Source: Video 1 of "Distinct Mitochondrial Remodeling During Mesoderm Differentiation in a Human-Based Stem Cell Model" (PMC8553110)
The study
The authors differentiate human pluripotent stem cells (embryonic and induced) along the mesoderm route towards cardiomyocytes in 96-well plates, and compare mitochondria and metabolism between stages, from S1 (undifferentiated, day 0) to S5 (days 12-15, cardiomyocyte and non-cardiac cells).

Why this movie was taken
To document the live culture at S5, here most likely from the human embryonic stem cell line 429. The protocol used the GSK3 inhibitor CHIR99021 (8 µM for hESCs, 24 h), then the WNT inhibitor IWP2 (from 72 h, for 48 h), with insulin-containing B27 medium from day 7. The image is a single greyscale panel that looks like transmitted light, with no evident fluorescent marker, so dark and bright areas do not identify cell types. The first and last frames show different views; whether the stage moved or clips were joined is not stated. No clock or scale bar is seen; frame interval, real duration and magnification are not given.

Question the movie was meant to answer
Does the S5 culture show any movement of its own and, if so, where in the field and with what pattern over time?

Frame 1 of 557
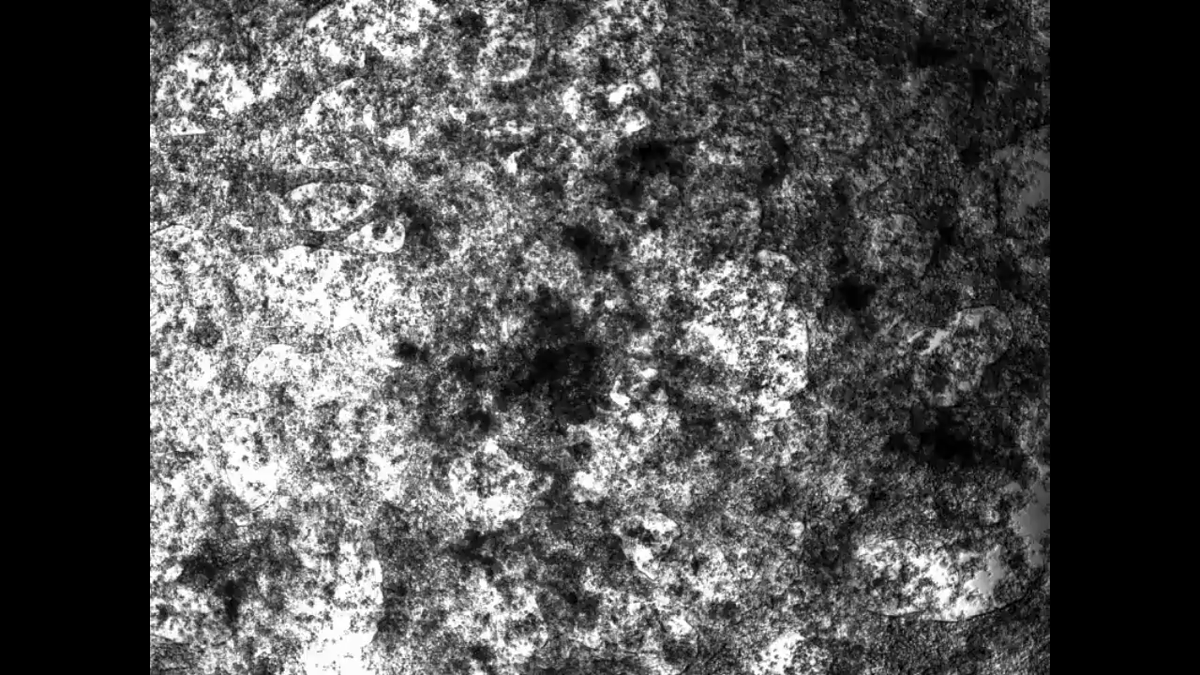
By S5, this culture should be a mixed tissue of cardiomyocytes and non-cardiac cells, such as fibroblast-like or endothelial cells, that grew out of one pluripotent population. CHIR99021 blocks GSK3, so β-catenin accumulates and pushes the cells into mesoderm; IWP2 then stops WNT secretion, which lets cardiac progenitors form. In other cultures made this way, cardiomyocytes begin beating without a nerve or pacing electrode: immature cells depolarise on their own, calcium enters and triggers further release from internal stores, and myosin pulls on actin in the sarcomeres. Gap junctions pass the depolarisation on, so coupled cells contract together, while mitochondria supply much of the ATP for contraction and calcium pumping. Non-cardiac cells would be tugged passively, so the movie tests whether any region moves rhythmically, and whether regions share a beat.

At this moment the cells form a crowded, nearly continuous layer, with few individual outlines resolvable. Light is blocked over several dense patches, probably where cells have piled up into several layers, and passes more easily through rounded, sharply bordered areas that are probably thinner or fluid-filled; a few smooth gaps near one edge look cell-free. Neither thickness nor brightness identifies cardiomyocytes, and one still cannot show whether anything is contracting.

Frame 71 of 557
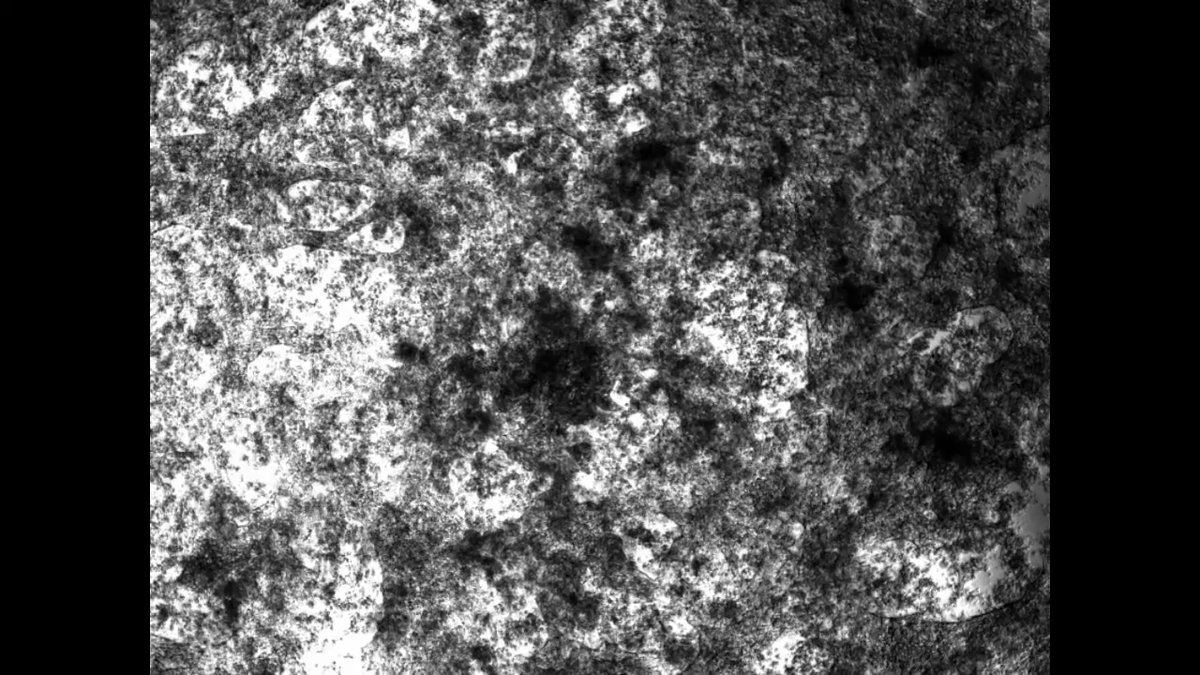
The tissue moves on its own in this interval, and the movement recoils and repeats, as expected if cardiomyocytes are beating. Cells just below the large rounded thin area slide to one side by roughly 0.4% of the field's width between frames 15 and 22, return by about frame 39, slide again from frame 51 and are back by frame 70. Two cycles about 33–36 frames apart are therefore visible. The darker tissue toward the cell-free gaps also swings back and forth, but at different moments, and the region of the oval and teardrop-shaped thin areas is dragged at frame 15 and springs back by frame 34.

Neighbouring regions move in different directions while the field as a whole stays put, so stage motion does not explain this. Calcium-triggered myosin shortening in some cells probably pulls their neighbours, which recoil as calcium is pumped away. Some moving cells may be passive: even in single human cardiomyocytes, contraction seems to push some areas away from the beating focus (PMC3984432). The interior of the rounded thin area hardly moves, and no cells leave their places, so junctions and matrix keep the layer anchored between beats.

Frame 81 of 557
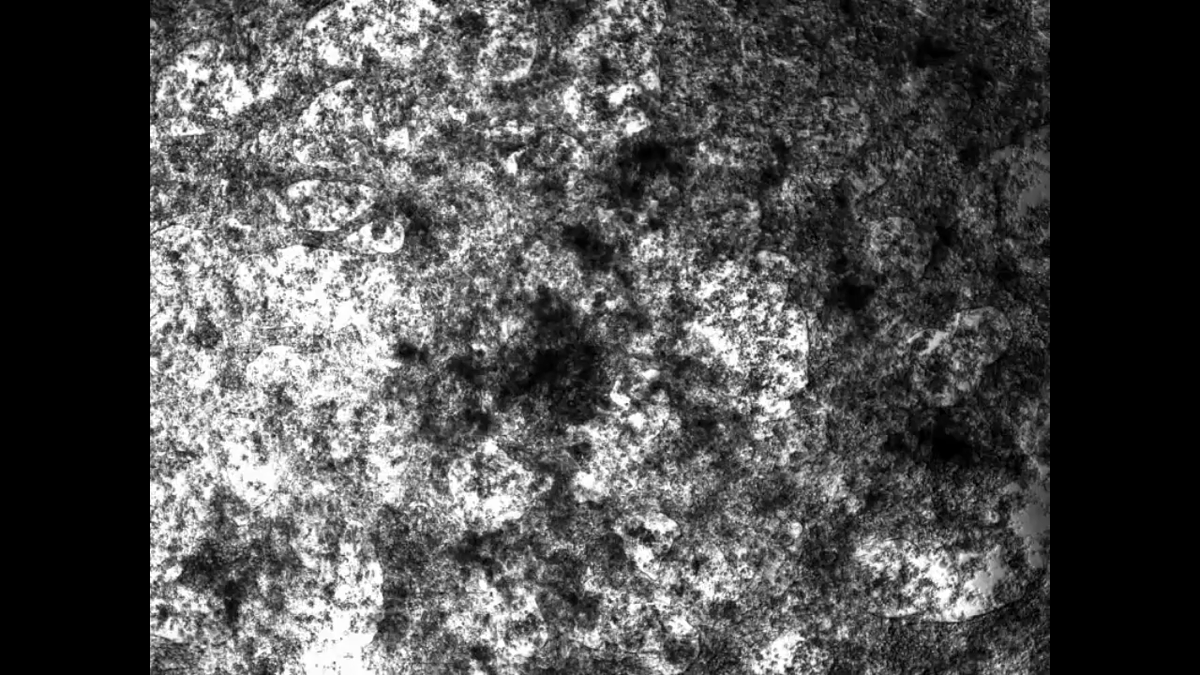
The rhythm continues over these ten frames as part of a cycle rather than a whole beat. At about frame 75 the cells below the large rounded thin area and the darker tissue toward the cell-free gaps each shift by roughly 0.2% of the field's width, in step with the earlier swings, and the tissue beside the oval thin area moves a little as well. The field as a whole stays put, and the rounded thin area itself barely moves.

The camera image refreshes only every four or five frames, so this interval contains one clear new moment of the tissue. It is too short to show recoil by itself. The shift at frame 75 follows the same paths as the previous swings, so active shortening, or recoil of tissue stretched by it, remains the best explanation. Which cells pull and which are pulled cannot be told from transmitted light.

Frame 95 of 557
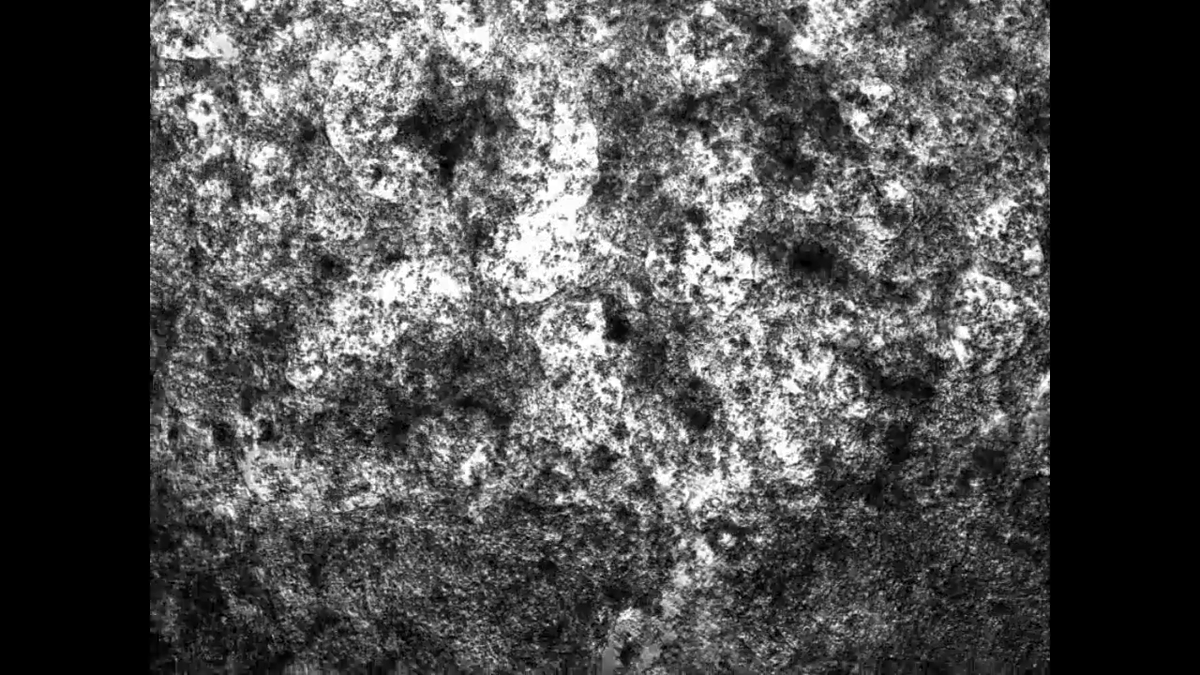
The culture has not reorganised itself. The view has been moved to overlapping tissue, since a star-shaped dense patch and the thin strip beside it carry over and everything then shifts together. A beat would look different: cardiomyocytes shorten locally, stretch their neighbours and recoil, so the spacing between structures would change. Here the broad thin areas, the curved strand of cells between two of them and the nearby dense patches keep their spacing, and the small late displacement is also shared, so it fits residual stage motion better than contraction.

The new region shows that the layer is uneven. Patchy tissue, with piled-up and thin areas side by side, gives way along a fairly straight border to a darker, finer-grained zone crossed by a narrow, lighter tract. That zone may be a more compact sheet of cells, though weaker illumination near the well wall could also darken it. Its cell type stays unknown, and weak beating could be hidden by the panning.

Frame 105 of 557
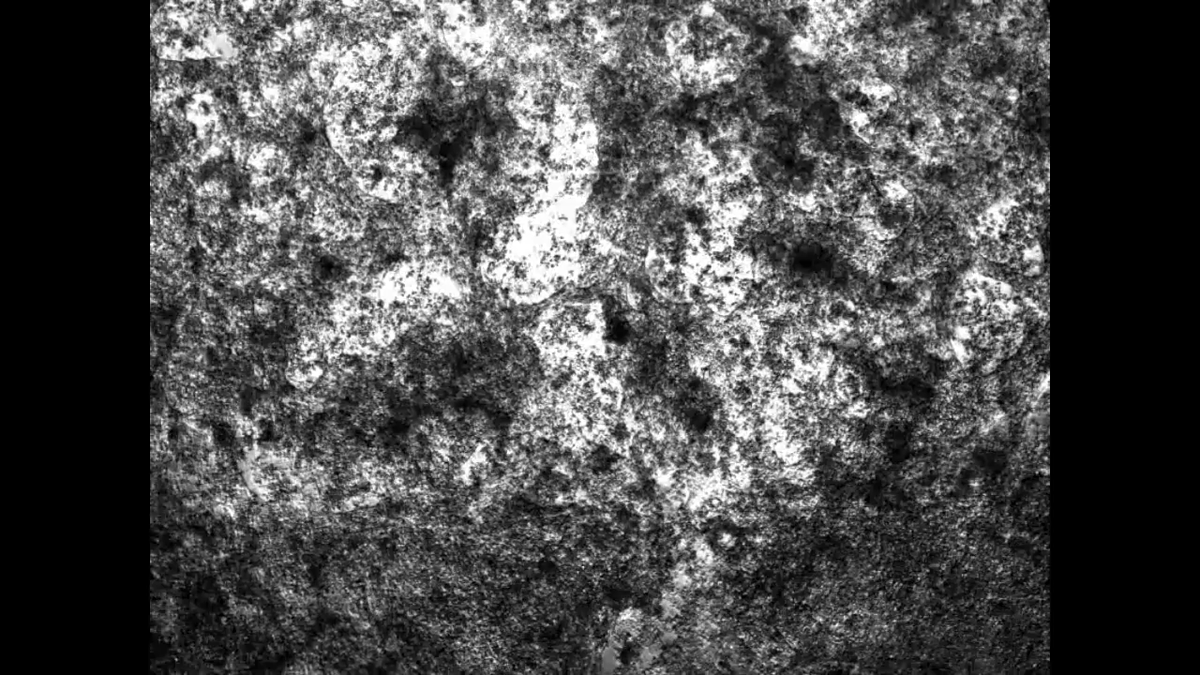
Contraction is visible in this new region as the view settles. The tissue beside the upper part of the thin strip shifts by about 0.2% of the field's width at frame 99 and returns by frame 103, and tissue in the far corner, away from the star-shaped patch, is pulled sideways by about 0.5% over the same frames. A small shared shift is left over from the pan, but these movements differ in direction and size from place to place, so they belong to the tissue.

Cardiomyocytes shortening near the strip and in the far corner probably drag the cells around them. The star-shaped patch and the finer-grained zone move much less. Those may be more weakly coupled, thicker or largely non-cardiac, and stillness does not decide between these. One movement and return is not yet a rhythm in this region, but it resembles the repeated swings seen before the stage moved.

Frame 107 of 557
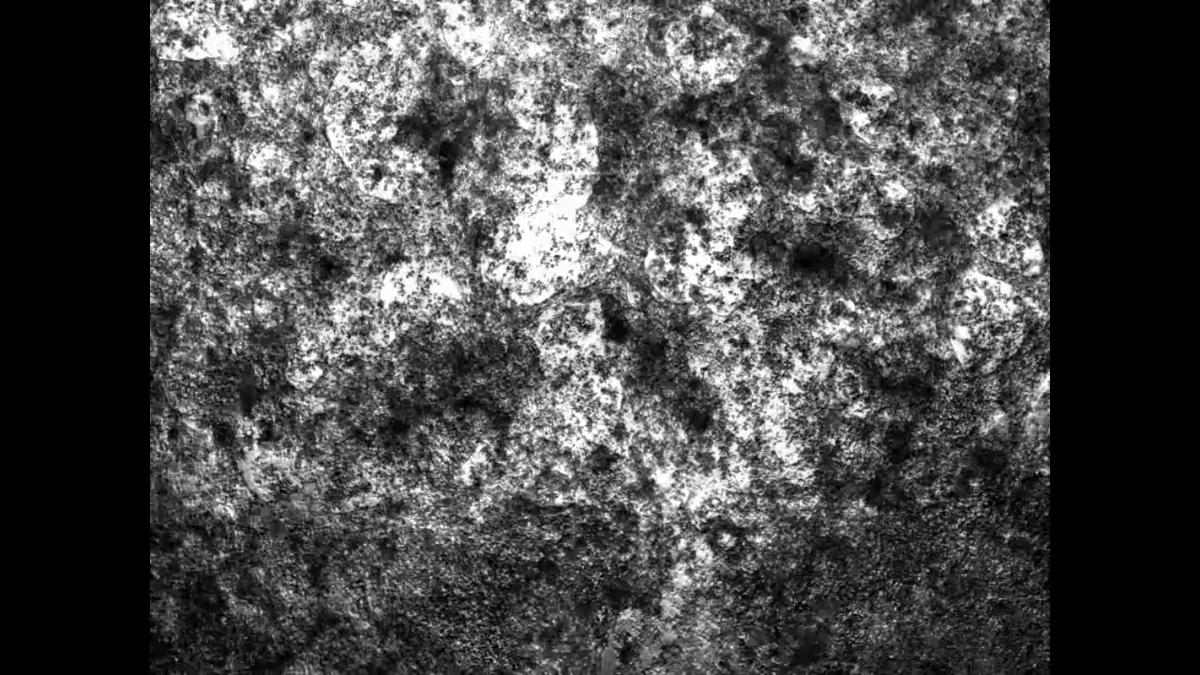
The tissue moves again here, in the single fresh camera image at frame 107. The small dense clump and the curved strand beside it both shift toward the large thin area, by about 0.15% and 0.07% of the field's width. The tissue in the far corner moves back by a similar small amount along a different line, and the star-shaped patch shifts slightly in yet another direction. A stage nudge would carry them all together.

A quick pull on the clump, probably from cardiomyocytes shortening beside the thin area, fits this pattern, while the far corner seems to be recoiling from its earlier pull. Different regions would then be at different points of the beat. The field also darkens slightly as a whole and some patches look smeared; camera adjustment and video compression account for that, so the shading by itself is not evidence of contraction. Recoil of the clump would settle the reading.

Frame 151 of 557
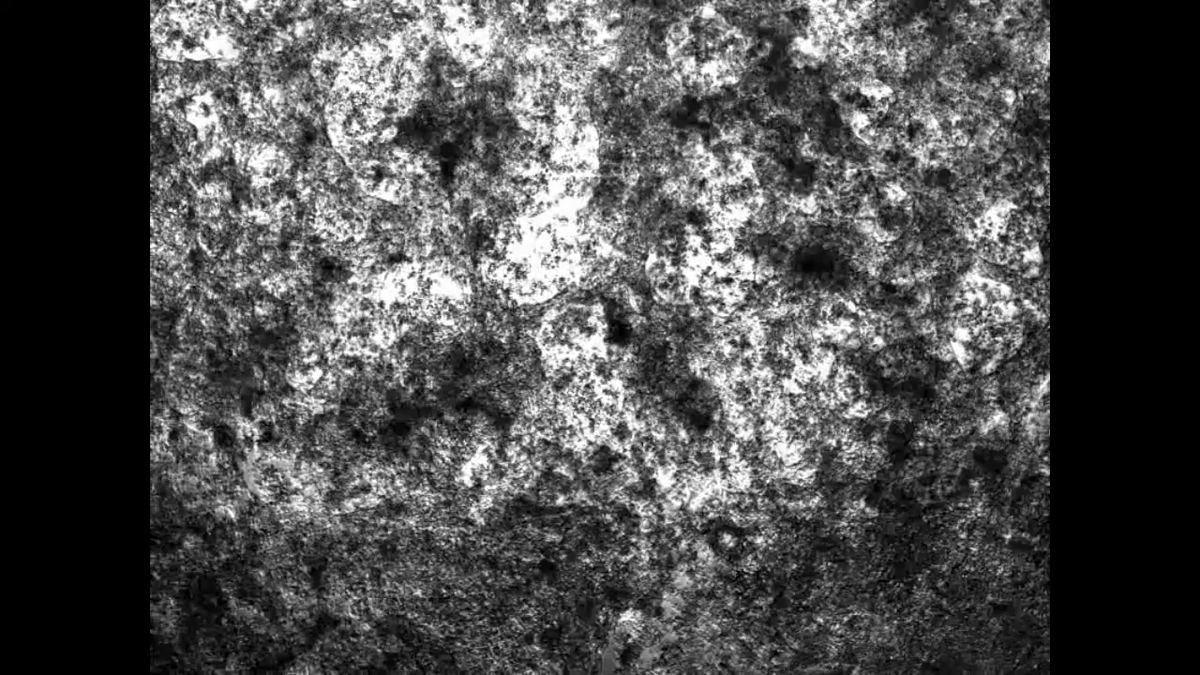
The first culture beats in this interval: the pull at frame 107 recoils and then recurs. The small dense clump drifts back over frames 110–133 and is pulled toward the large thin area again at frame 140, by about 0.3% of the field's width, 33 frames after the first pull. It has largely returned by frame 151. The tissue beside the thin strip makes its own excursion at about frame 133, some 34 frames after the one at frame 99, and the far corner swings one way by frame 122, back by 136 and away again by 151.

Fast shortening and slower return is what a cardiomyocyte twitch should look like, because calcium is released quickly and cleared more slowly. The regions share a similar interval but not the same moment, so the beat either spreads slowly, is passed on mechanically, or arises in several groups of cells. Movement fades toward the finer-grained zone near the well edge, and the tract through it stays almost still. The slight brightening from about frame 140 covers the whole field and is probably a camera adjustment.

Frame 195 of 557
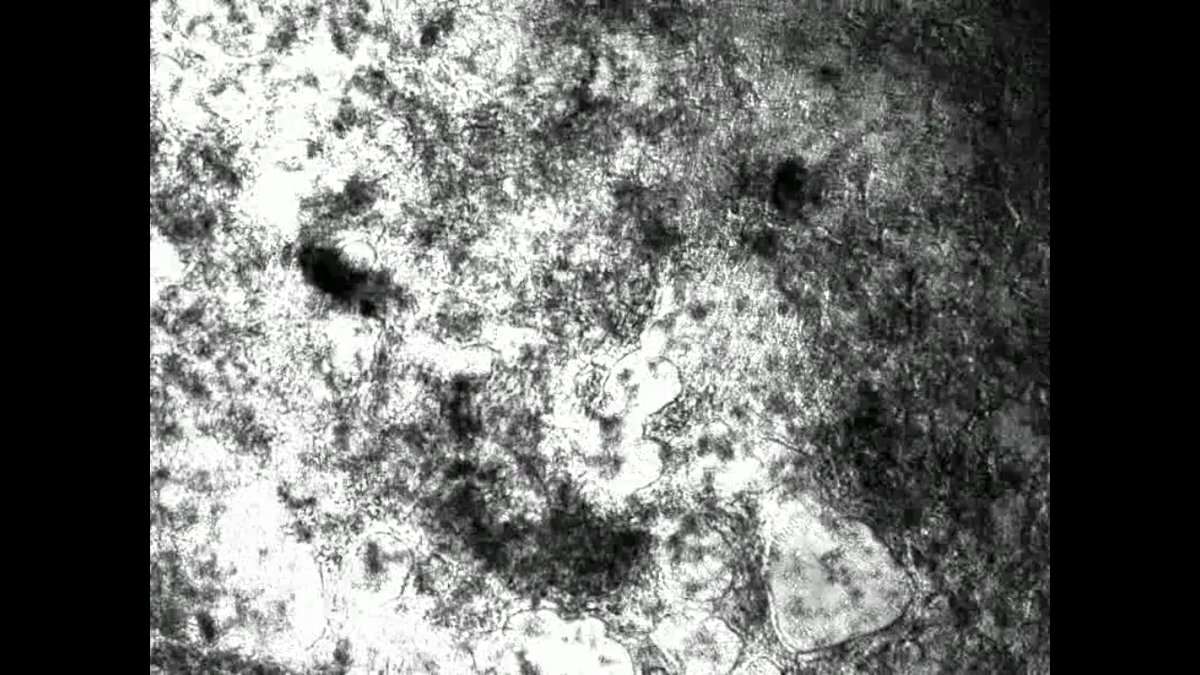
The movement here comes from the stage, which leaves the first culture, crosses the plastic between wells and enters what appears to be a neighbouring well. The cells now in view therefore belong to a separate tissue. With no gap junctions or shared matrix across the wall, any beat here would have its own pacemaker cells and rhythm, whatever the first well was doing.

The first culture darkened further as its edge approached, and this one is also dim beside its wall, so shading near the wall now seems a likelier reason for the earlier fine-grained zone's darkness than a compact cell sheet.

The new layer is again uneven: piled-up clumps lie among lobed thin areas and a sharply bordered triangular one, possibly fluid-filled or cell-poor. As the view slides in, its elongated dense clump and a smaller one keep their spacing, so I see no shortening between them. Panning could hide weaker beating; a settled view will test this culture better.

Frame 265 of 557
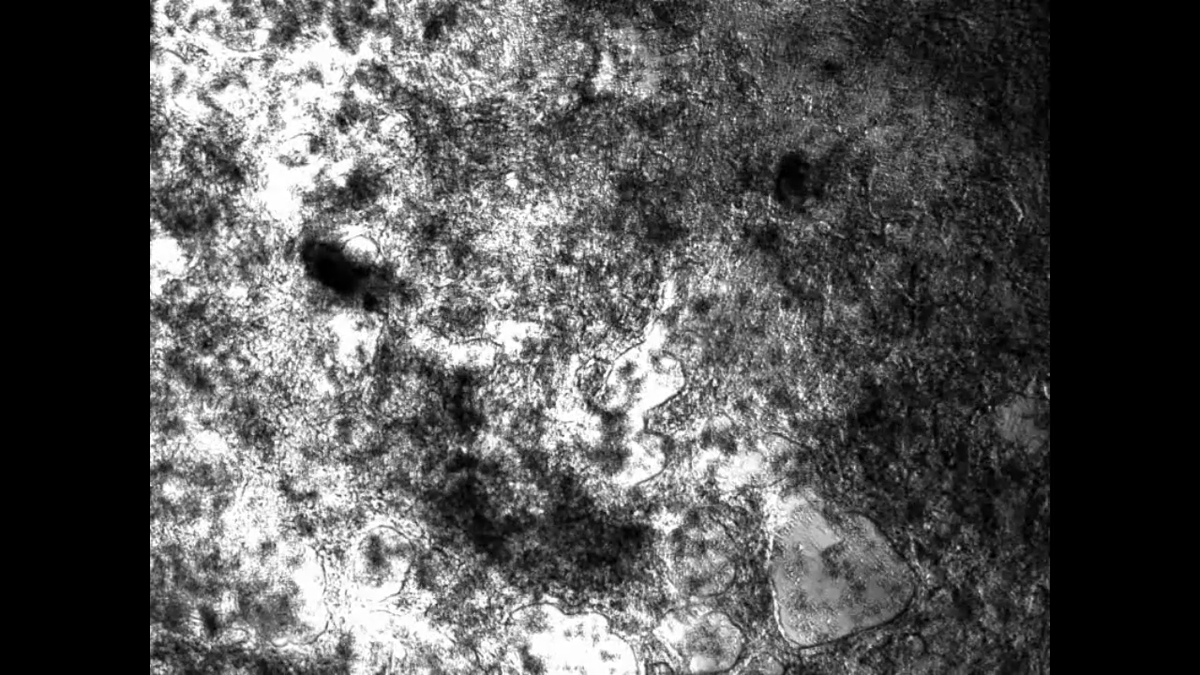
The second culture also moves on its own, mainly in the tissue away from the wall. As the view settles, the broad dark mass and the small round clear area near it shift by up to 0.3% of the field's width around frames 210–219 and recoil by about frame 231. At frames 253–256 the tissue along the lower edge of the dark mass is pulled, and the tissue beyond the elongated dense clump jumps at the same time and starts to slide back. The stage also creeps until frame 240, but that carries the whole field equally, and these movements remain once it is allowed for.

Cardiomyocytes in and around the thick tissue are therefore probably shortening and relaxing. The tissue on the wall side, around the smaller clump, stays nearly still, so contraction here is local rather than shared by the whole layer.

The whole field dims early and then steadies, which fits the camera adapting after the pan; a wave of contraction would not darken everything together. Textured tissue now appears in areas that looked blank, so my previous note overstated how thin or cell-poor some of this layer is. The triangular area also contains fine specks, possibly sparse cells or debris, so its fluid-filled nature remains a guess.

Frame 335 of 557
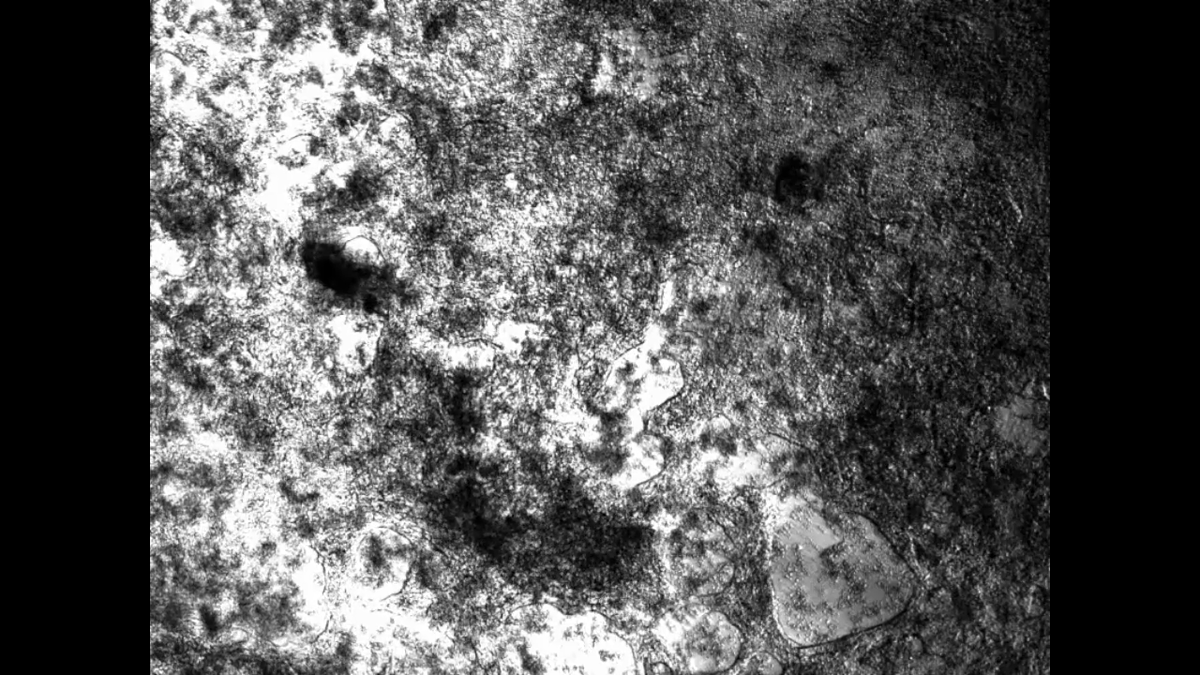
The second culture beats repeatedly here, most clearly away from the wall. The tissue beyond the elongated dense clump relaxes to its resting place by about frame 280, is pulled again within one camera refresh at frame 298, slides back over the next 20 frames and is pulled again at frame 333. Including the pull at frame 256, the intervals are about 42 and 35 frames. The lower edge of the broad dark mass and the round clear area near it swing by 0.2–0.4% of the field's width, at slightly different moments, and the near border of the triangular area is tugged as well.

Abrupt shortening followed by slow return fits cardiomyocytes, which release calcium faster than they remove it; in other single human cardiomyocytes, relaxation also took longer than contraction (PMC3984432). The tissue around the smaller clump, near the wall, moves far less. It may hold few cardiomyocytes, be firmly anchored or be poorly coupled to the beating region.

The specks in the triangular area become clearer but keep their general arrangement, so they are probably attached cells or stuck debris rather than particles drifting in fluid.

